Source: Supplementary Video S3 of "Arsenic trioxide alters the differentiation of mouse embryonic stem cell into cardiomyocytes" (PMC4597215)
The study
The authors differentiate mouse embryonic stem cells (R1 line) into cardiomyocytes through embryoid bodies, with arsenic trioxide (ATO; 0.1, 0.5 or 1.0 µM) or only its NaOH vehicle (control) in the medium throughout the 15 days, and examine gene expression, sarcomeric proteins and contractile activity.

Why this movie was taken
It is one of four videos of cardiomyocyte syncytia, used to compare contractile activity between conditions. The caption does not give the treatment; if the four videos follow the paper's dose order (control, 0.1, 0.5, 1.0 µM), this one is 0.5 µM ATO, but that is unsure. Single greyscale transmitted-light view, no fluorescent marker. Embryoid bodies were plated on gelatin-coated glass-bottom dishes, cultured to day 15 and filmed in a Nikon BioStation IM at 37 °C and 5% CO2. Frame interval, duration and scale are not given; many of the 630 frames are repeats (about 225 distinct).

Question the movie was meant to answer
What contractile movement, if any, does the syncytium show: how often, how large and fast, and over how much of the field?

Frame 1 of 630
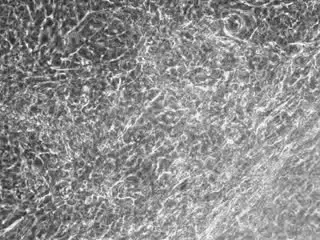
The culture is a dense, multilayered outgrowth from mouse embryoid bodies at day 15, in which stem-cell-derived cardiomyocytes probably lie among and over non-muscle cells such as fibroblast-like and endodermal types; without a marker, the two cannot be told apart by shape. The cells pack edge to edge, and refraction at their borders makes the contrast. Toward one side they form long, parallel, oblique bundles, while elsewhere they are polygonal or randomly oriented, so any pull is likely to have a preferred axis only in the aligned part.

In such cultures generally, pacemaker-like cells depolarise spontaneously and gap junctions pass the action potential to neighbours. Calcium entering through L-type channels triggers more release from the sarcoplasmic reticulum, myosin pulls on actin in the sarcomeres, and adherens junctions transmit the shortening until calcium is pumped away. Arsenic present throughout differentiation could weaken this by reducing the number of cardiomyocytes, disordering sarcomeres, or disturbing calcium handling or coupling. The movie tests the combined output, movement, and this dish may be the 0.5 µM one.

The sheet here is intact and confluent, with no obvious gaps or widespread rounding to suggest mass death. One frame cannot show whether it is relaxed, contracting or silent, so it serves as the positional reference.

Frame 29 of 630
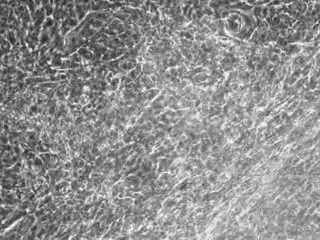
The syncytium beats three times in this short stretch, near frames 3, 15 and 25, and rests between them and at frames 18 and 29. In each beat a bright junction beside an oval formation moves toward the central cells by roughly 0.6–0.8% of the field width. The rounded cluster follows less, and cells in the corner diagonally opposite the cluster move too, so contraction involves much of the sheet. The ground beyond the oblique bundles stays fixed, which rules out a shift of the whole dish.

Myocytes spread over this area are probably firing together: pacemaker-like cells depolarise, gap junctions pass the impulse on, and released calcium lets cross-bridges shorten the cells. Each movement is over within a few frames and the tissue returns to its starting position, so calcium is probably cleared quickly.

The beats come about 11–12 frames apart, the first hint of a regular pacemaker, though three beats are too few to judge. The culture is clearly active, but the unknown frame interval prevents a rate.

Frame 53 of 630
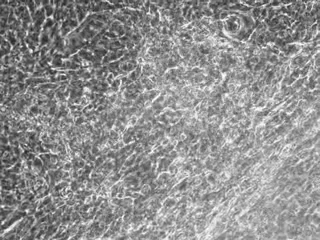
The syncytium keeps its rhythm: a small movement appears at frame 39 and a full contraction at frame 53, about 14 frames apart. At frame 53 the bright junction is pulled toward the central cells by close to 0.9% of the field width and the oval formation moves with it. The rounded cluster is drawn in less, and cells on the other side of the central patch move toward it from their side. The oblique bundles move only along their near edge, and the ground beyond them stays fixed.

Motion converging from several sides is what shortening of the central tissue would produce, with myocytes there firing together and pulling through their junctions on softer or less active neighbours. A shift of the dish or a refocus would not converge.

The movement at frame 39 is about a quarter of the size of the one at frame 53. With so few distinct images per beat, it was probably caught while relaxing, so it need not mean a weak beat. The return from frame 53 is not yet visible.

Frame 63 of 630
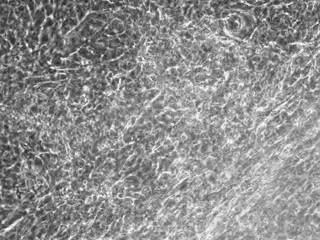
The syncytium relaxes, completing the beat at frame 53. By frame 55 the oval formation, the bright junction and the rounded cluster have sprung back away from the central cells. The cells on the other side of the patch and in the corner opposite the cluster have returned too. The ground beyond the oblique bundles never moved.

The recovery is over within two frames and the sheet then holds still through frame 63. Calcium is probably being pumped back into the sarcoplasmic reticulum and out of the cells, so cross-bridges detach and the stretched matrix and neighbouring cells recoil. The quick, complete return suggests that relaxation works well here and that little tension is kept between beats.

The rest of about eight frames fits the earlier spacing of 11–14 frames, so the next contraction would be expected soon after this interval. Steady firing would point to a pacemaker that dominates the tissue. Nothing in the movement alone says whether arsenic is present or acting.

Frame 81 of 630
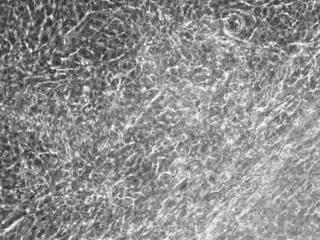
The syncytium beats twice more, near frames 67 and 79, and is back at rest by frame 81. At frame 79 the bright junction is drawn toward the central cells by about 0.9% of the field width, as at frame 53. The rounded cluster, the opposite cells and the far corner move with it. The movement at frame 67 is about half as large, probably because the image caught the tissue partway through relaxing.

Seven beats now lie about 10–14 frames apart, so one pacemaker region is probably discharging regularly and its impulse reaches this field each time. In mouse embryonic-stem-cell cardiomyocytes, such spontaneous beating depends on L-type calcium channels and sodium-calcium exchange, and is tuned by calcium release from the sarcoplasmic reticulum and by the pacemaker current (PMC6042741).

The return within two frames of the largest position again leaves no visible shortening. Calcium probably falls far enough in each cycle for the cells to relengthen fully.

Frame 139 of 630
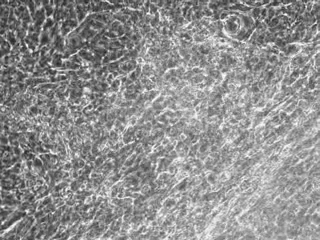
The syncytium goes on beating, with movements seen near frames 107, 117 and 139, and is contracted at frame 139. The geometry repeats: the bright junction moves toward the central cells by about 0.9% of the field width, the oval formation is carried along, the rounded cluster follows less, and the cells on the opposite side move inward. The ground beyond the oblique bundles stays fixed.

The same coupled myocytes are probably re-excited each time, with calcium release and force fully recovered in between. Full-sized contraction at frames 53, 79 and 139 shows no fading.

Two gaps are longer, from 79 to 107 and from 117 to 139. Each is close to two of the usual cycles, and only a faint displacement appears near frame 95 and no clear movement near frame 129. A beat lasting a few frames can fall between the distinct images, so missed beats are the simplest reading, although a skipped pacemaker discharge or a blocked impulse would look the same. Relaxation from frame 139 is not yet visible.

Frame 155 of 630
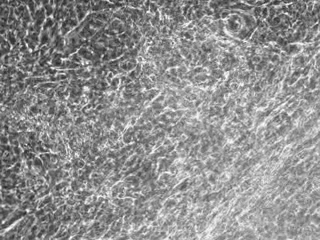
The syncytium relaxes from frame 139, beats again at frame 151 and is at rest by frame 155. The bright junction is back in place by frame 141, moves toward the central cells again by about 0.9% of the field width at frame 151, and has lost most of that by frame 153. The rounded cluster, the opposite cells and the far corner share both movements, while the ground beyond the oblique bundles stays fixed.

This beat shows relaxation caught in progress. At frame 153 the junction keeps about a third of its shift, whereas the far corner still has more than half. Relaxation may therefore not be simultaneous across the sheet, because calcium falls at different speeds, or because the corner is freed as the central cells stop pulling against it.

The contraction comes 12 frames after the last and is just as large. Calcium handling probably recovers within one cycle, and full relengthening by frame 155 argues against lasting contracture.

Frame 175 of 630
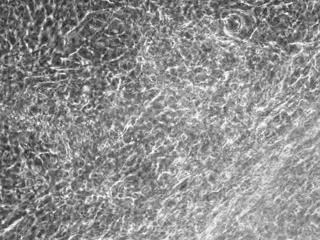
The syncytium beats twice more, near frames 162 and 173, and is back at rest by frame 175. The first is caught only in part. At frame 161 cells in the corner opposite the rounded cluster have shifted while the bright junction is still in place; at frame 163 both are slightly displaced. At frame 173 the full pattern returns, with the junction drawn toward the central cells by about 0.8% of the field width.

Corner movement without junction movement suggests that activation may reach that corner before the centre, as it would if the impulse spread from that side. One partly caught beat cannot settle this.

The spacing remains close to 11–12 frames, so the beat at 173 continues a steady rhythm. Calcium release and reuptake are probably completing within each cycle, and similar full-sized shifts suggest that the same myocytes respond every time. Rest at frame 175, two frames after the full contraction, again shows rapid relengthening.

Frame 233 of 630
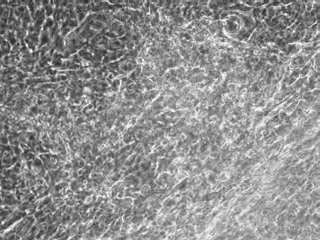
The syncytium beats five times, near frames 185, 197, 209, 220 and 233, and is contracted at frame 233. The spacing is 11–13 frames throughout. The movements at 185, 197 and 209 look progressively smaller, but the one at 233 is again full-sized, with the bright junction about 0.9% of the field width nearer the central cells. The smaller ones were probably caught later in relaxation, so they do not show failing force.

The beat near frame 220 reveals an order. At frame 219 cells in the corner opposite the rounded cluster are already strongly displaced outward while the junction has made about a third of its shift. By frame 221 the junction is near its full shift and the corner has been partly drawn back. Contraction therefore starts in or beyond that corner and the central patch follows, as an impulse spreading through gap junctions would do.

The regular spacing points to one dominant pacemaker, probably on that side. Relaxation from frame 233 is not yet visible.

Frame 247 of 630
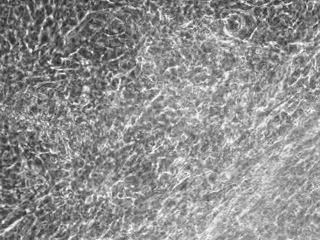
The syncytium relaxes from frame 233, beats fully at frame 245 and is at rest again by frame 247. At frame 245 the bright junction is drawn toward the central cells by roughly 0.8% of the field width, almost as far as at 233. The rounded cluster, the opposite cells and the far corner all take part, so this is a complete beat of the same kind. The ground beyond the oblique bundles stays fixed.

The 12-frame gap matches the rhythm seen so far and needs no special cause such as an afterdepolarisation. The pacemaker probably discharged on time and the impulse reached the same myocytes.

Full rest between the beats means that calcium is probably cleared quickly enough to prevent fusion into sustained tension, and the nearly equal size suggests that the calcium stores refill within one cycle. Rest by frame 247 shows that relengthening takes about two frames of a roughly 12-frame cycle, leaving the tissue slack for much of it.

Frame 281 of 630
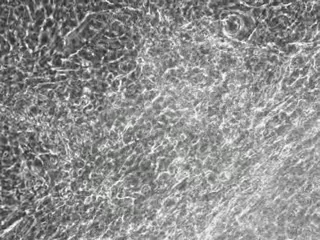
The syncytium beats at frames 257, 269 and 281, 12 frames apart, and is contracted at frame 281. The first two are caught at the start of contraction. Cells in the corner opposite the rounded cluster are already pulled strongly away from the centre, while the bright junction has made only about a quarter of its usual shift and leans toward that corner too. At frame 281 the pattern is the full one: the junction and its neighbours have closed in on the central cells by about 0.9% of the field width.

As near frame 220, the corner leads and the centre follows, which supports activation spreading from that side. Before its own myocytes contract, the central tissue is probably stretched passively toward the active corner. Once they shorten, the corner is pulled partly back.

The equal spacing supports a steady pacemaker, and the full shift at 281 shows no fatigue. Mechanical pulling from a strongly contracting area outside the field could start the movement in the same way. Relaxation is not yet visible.

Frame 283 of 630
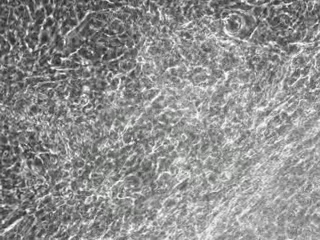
The syncytium relaxes within two frames, completing the beat at frame 281. The bright junction moves back away from the central cells by close to 0.9% of the field width and the oval formation returns with it. The rounded cluster, the cells on the opposite side of the central patch and the far corner also recoil to their resting places. Only the outer part of the oblique bundles and the ground beyond them had nothing to recover.

Calcium is probably falling across the sheet almost together, so cross-bridges detach and the stretched neighbours and matrix pull the tissue back to length. The cluster lies well outside the central cells yet recoils with them, so the pull spreads through junctions and matrix before fading.

The recovery matches earlier beats in speed and size. Contraction and relaxation therefore look reproducible, as does their timing of about 12 frames, with no sign that any part of the sheet stays shortened.

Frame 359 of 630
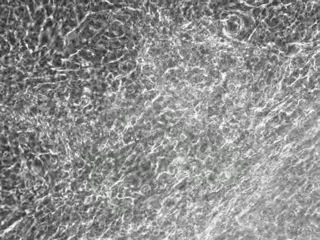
The syncytium beats seven times, near frames 292, 305, 314, 326, 337, 348 and 359, and is contracted at frame 359. The gaps are about 9–13 frames, which is as even as these repeated images allow. At frame 359 the bright junction is about 0.9% of the field width nearer the central cells, as large as in early beats, with the star-shaped border and the rounded cluster drawn in less. Opposite cells move toward the centre from their side, and the ground beyond the oblique bundles stays fixed.

The beats near 292 and 326 were each caught twice. Both times the corner opposite the cluster is displaced first and the centre reaches its peak two frames later. With the same order near 220, this makes a spreading activation from that side the best reading.

Each intervening rest returns the structures to their starting places. The pacemaker probably keeps a steady rate and the impulse keeps crossing the same path, with neither fatigue nor obvious recruitment of new myocytes. Relaxation from 359 is not yet visible.

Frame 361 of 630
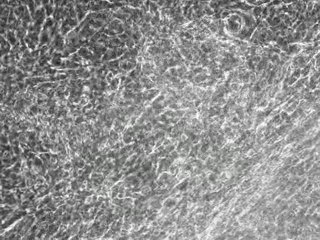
The syncytium relaxes, completing the beat at frame 359. By frame 361 the bright junction has moved back away from the central cells by about 0.9% of the field width. The star-shaped border and the rounded cluster recoil less, and the oval formation regains much of its rim. The cells on the opposite side of the central patch and those in the far corner return as well, so the strain fades with distance mainly toward the oblique bundles, whose outer part stays still.

Cross-bridges are probably detaching almost together as calcium falls, and the stretched neighbours and matrix supply the recoil. A slow or staggered calcium decline would be expected to draw the return out. None is resolved here, though repeated frames limit how finely its speed can be read.

Relaxation therefore still looks intact after more than half the recording and about thirty beats, with the shift as large as at the start. No residual shortening is evident at frame 361.

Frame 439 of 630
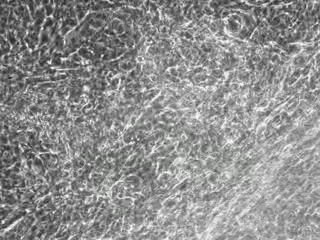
The syncytium beats five times, near frames 370, 383, 394, 407 and 419, and is at rest at frame 439. At 383 and 407 the bright junction is drawn most of its usual distance toward the central cells. At 370, 394 and 419 the images catch only the start: the corner opposite the rounded cluster is already strongly displaced while the junction has barely moved. Around frame 407 both stages appear in order, the corner first at 405 and the centre at 407.

The corner thus leads again, and the central cells probably shorten when the impulse arrives a frame or two later. Most spacing stays at 11–13 frames, so the pacemaker has not slowed.

A beat would be expected near frame 431, but none is resolved. It could have fallen between distinct images, as a contraction lasts only a few frames, or the pacemaker or conduction may have skipped once. The structures return to the same resting positions after each beat, so the patch is not held in sustained contraction.

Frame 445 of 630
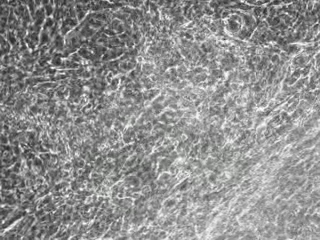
The syncytium beats again: it rests through frame 441, is fully shortened at frame 443 and is back at rest by frame 445. The bright junction moves toward the central cells by about 0.9% of the field width and returns. The star-shaped border and the rounded cluster follow less, and the opposite cells and the far corner move and recover too. The oval rim stays blurred at frame 445 although its surroundings are back in place, so this is more likely compression than residual tension.

Shortening and recoil fit within about four frames, so the myocytes probably raise and clear calcium quickly, with stretched neighbours restoring their length. The same size and pattern suggest that the same coupled cells fired.

The contraction comes 24 frames after the one near 419, twice the usual spacing, so it falls where the steady rhythm would put it. The pacemaker therefore probably kept time and the beat near 431 was either missed between images or failed to conduct. A whole beat can clearly hide in a few frames.

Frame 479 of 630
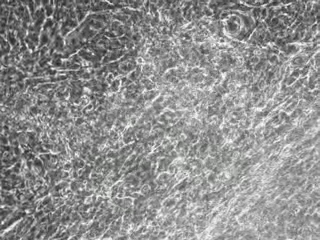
The syncytium beats three times, near frames 455, 468 and 479, and is contracted at frame 479. At 468 and 479 the bright junction is drawn toward the central cells by about 0.7–0.9% of the field width. The star-shaped border and the rounded cluster follow less, and the opposite cells move inward. The oval rim is crisp between beats, so the blur at frame 445 was not residual tension.

Frame 455 shows something else: the corner opposite the cluster is displaced by about half its usual amount while the centre has not moved. This is probably the very start of a beat, before the impulse reaches the central myocytes, and the central contraction then fell between images. Conduction that failed before the centre is possible too, but the movie does not capture enough of this beat to decide.

The spacing of 11–13 frames continues the same rhythm. Calcium probably falls far enough in each cycle for cross-bridges to detach and full force to redevelop, with no obvious loss of amplitude.

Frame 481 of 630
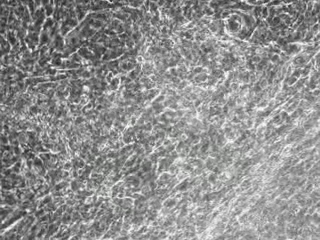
The syncytium relaxes from the contraction at frame 479 and is back at rest by frame 481. The bright junction moves back away from the central cells by about 0.9% of the field width and the oval formation regains its rim. The star-shaped border and the rounded cluster recoil less, and the opposite cells and the far corner return too. The near edge of the oblique bundles also gives way and comes back, but their farther parts do not, so strain fades with distance in that direction.

This beat followed the previous one by about 11 frames, the usual spacing, and its recoil is as quick as in early beats. The myocytes probably clear calcium and detach cross-bridges fast enough for this rate, with no sign of summed tension.

The bundle cells may be non-muscle, or myocytes too weakly coupled to shorten. The smooth decline of movement across them, largest at the edge nearest the centre, is what passive stretching would give. A further beat near frame 490 would fit the rhythm.

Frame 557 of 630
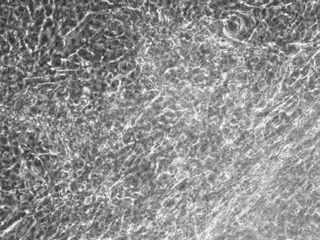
The syncytium beats seven times, near frames 491, 501, 512, 523, 535, 546 and 557, and is contracted at frame 557. The gaps are 10–12 frames, so the beat expected near 490 occurred and the rhythm holds. At frame 557 the bright junction is about 0.7% of the field width nearer the central cells, slightly short of its full shift, while the corner opposite the rounded cluster is displaced more than usual. This probably is a beat caught just before its peak.

The beat near 512 was caught twice, and again the corner is displaced first, at 511, with the centre following by 513. Activation therefore still spreads from that side late in the recording, along the same path as before.

The same myocytes are probably re-excited by a steady pacemaker, and shifts near 523 as large as early ones give no sign of failing force. Smaller ones such as 535 fit images taken early or late in a beat. Relaxation from 557 is not yet visible.

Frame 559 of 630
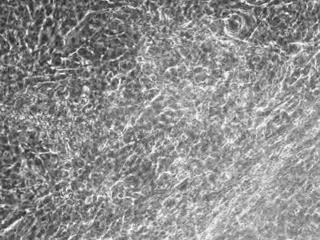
The syncytium relaxes within two frames, completing the beat at frame 557. The bright junction springs back away from the central cells by a little over half a per cent of the field width, the star-shaped border and the rounded cluster recoil less, and the oval formation regains its rim. The corner opposite the cluster, which was displaced farthest for its usual range, returns too. Cells between the junction and the oblique bundles recoil, and the nearest edge of the bundles gives slightly, while their farther parts stay put.

Calcium is probably falling across the sheet almost at once, so cross-bridges detach and the stretched neighbours and matrix pull it out again. The graded movement of the bundle edge supports passive dragging rather than contraction there.

The recoil is as quick as in early beats, with no sign of relaxation failing late in the recording. Little or no shift remains at frame 559, so the resting length appears to be regained in full.

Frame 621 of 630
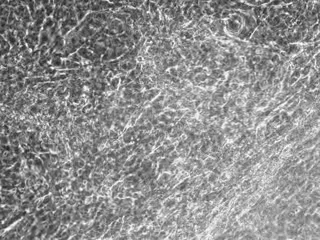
The syncytium still moves rhythmically, but only small displacements are seen: a faint one near frame 583 and clearer ones near 595, 607 and 618. The corner opposite the rounded cluster moves by a third to a half of its usual amount at the last three. The bright junction makes at most about a fifth of its usual shift, and at 607 it does not move. All structures are at or near rest at frame 621.

The spacing is still about 12 frames, so the pacemaker is probably firing as before. No beat is resolved near 570, but 571–595 would be two such cycles.

The small size has two readings. Images may be catching each beat only at its start or end, as at frame 455, because their spacing and the rhythm have fallen into step. Alternatively, the central myocytes may now be contracting weakly or the impulse may not reach them. No full contraction appears for about 60 frames, so the movie cannot separate these. The resting position is unchanged, so there is no contracture, and nothing here points to arsenic as a cause.

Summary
The embryoid-body outgrowth beats rhythmically through the recording. In each cycle, cells in or beyond the corner diagonally opposite the rounded cluster move first. The central tissue then shortens, drawing the bright junction, the oval formation, the cluster and the cells on the other side of the patch toward it. This order appears in all five beats whose onset and peak were both caught (219–221, 291–293, 325–327, 405–407, 511–513). It fits an impulse spreading from that side through gap junctions, with calcium release and cross-bridge force following. In mouse embryonic-stem-cell cardiomyocytes, beating depends on L-type calcium channels and sodium-calcium exchange, tuned by sarcoplasmic-reticulum release and pacemaker current (PMC6042741).

The tissue returns to the same resting position after each beat, usually within two frames of the peak, with no contracture. Full-sized shifts are seen up to about frame 523 and a nearly full one at 557; later ones look small, perhaps because of when images were taken. Arsenic's contribution cannot be judged from this dish alone.

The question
The movie largely answers it: the syncytium contracts regularly.

How often: 48 movements are detected, 49 with a faint one at 583, mostly 10–14 frames apart, averaging about 12. Four longer gaps (79–107, 117–139, 419–443, 557–583) each fit two cycles, so beats there were probably missed or skipped. No rate in hertz follows without a frame interval.

How large: the junction moves up to about 0.9% of the field width.

How fast: contraction and recoil fit within about four to six frames, less than half a cycle.

How much: about 40% of the field moves by more than 0.3% of its width at peak, and a weaker pull reaches most of it. The outer oblique bundles and the ground beyond them stay still. Treatment, true speed and force remain unknown.

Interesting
First, the corner leads and the centre follows by a frame or two. Electrical spread from a pacemaker on that side is the likeliest cause, but mechanical pulling by contracting tissue outside the field could start the movement. In human stem-cell cardiomyocyte sheets, excitation spread one way while contraction began at several sites (PMC7511828), so motion alone does not map the impulse. Confidence in the order is high, in its cause moderate. Voltage and calcium mapping over a wider field would test it.

Second, the oblique bundles, though aligned, seem mostly passive: movement falls smoothly from their near edge to nothing beyond. They may be non-muscle cells, uncoupled myocytes, or myocytes too weak to move a tethered layer. I am fairly sure of the limited strain, unsure of identity. Staining the same field for troponin T, vimentin and connexin-43, plus local pacing, would test this.

Third, the beat is steady but modest. Measured alike, the companion Videos S1 and S2 move roughly two and a half times farther at similar frame spacing (about 14 and 12), while S4 barely moves. Scale, field and treatment are not given, so this is no dose comparison. In older, day-18 embryoid bodies, 72 h of arsenic trioxide raised beat frequency at all three doses but lowered contraction velocity and force only at 1.0 µM (PMC8633008). A regular rhythm therefore neither shows nor excludes an arsenic effect. Many dishes of known dose, filmed with continuous capture and traction-force microscopy, would decide.

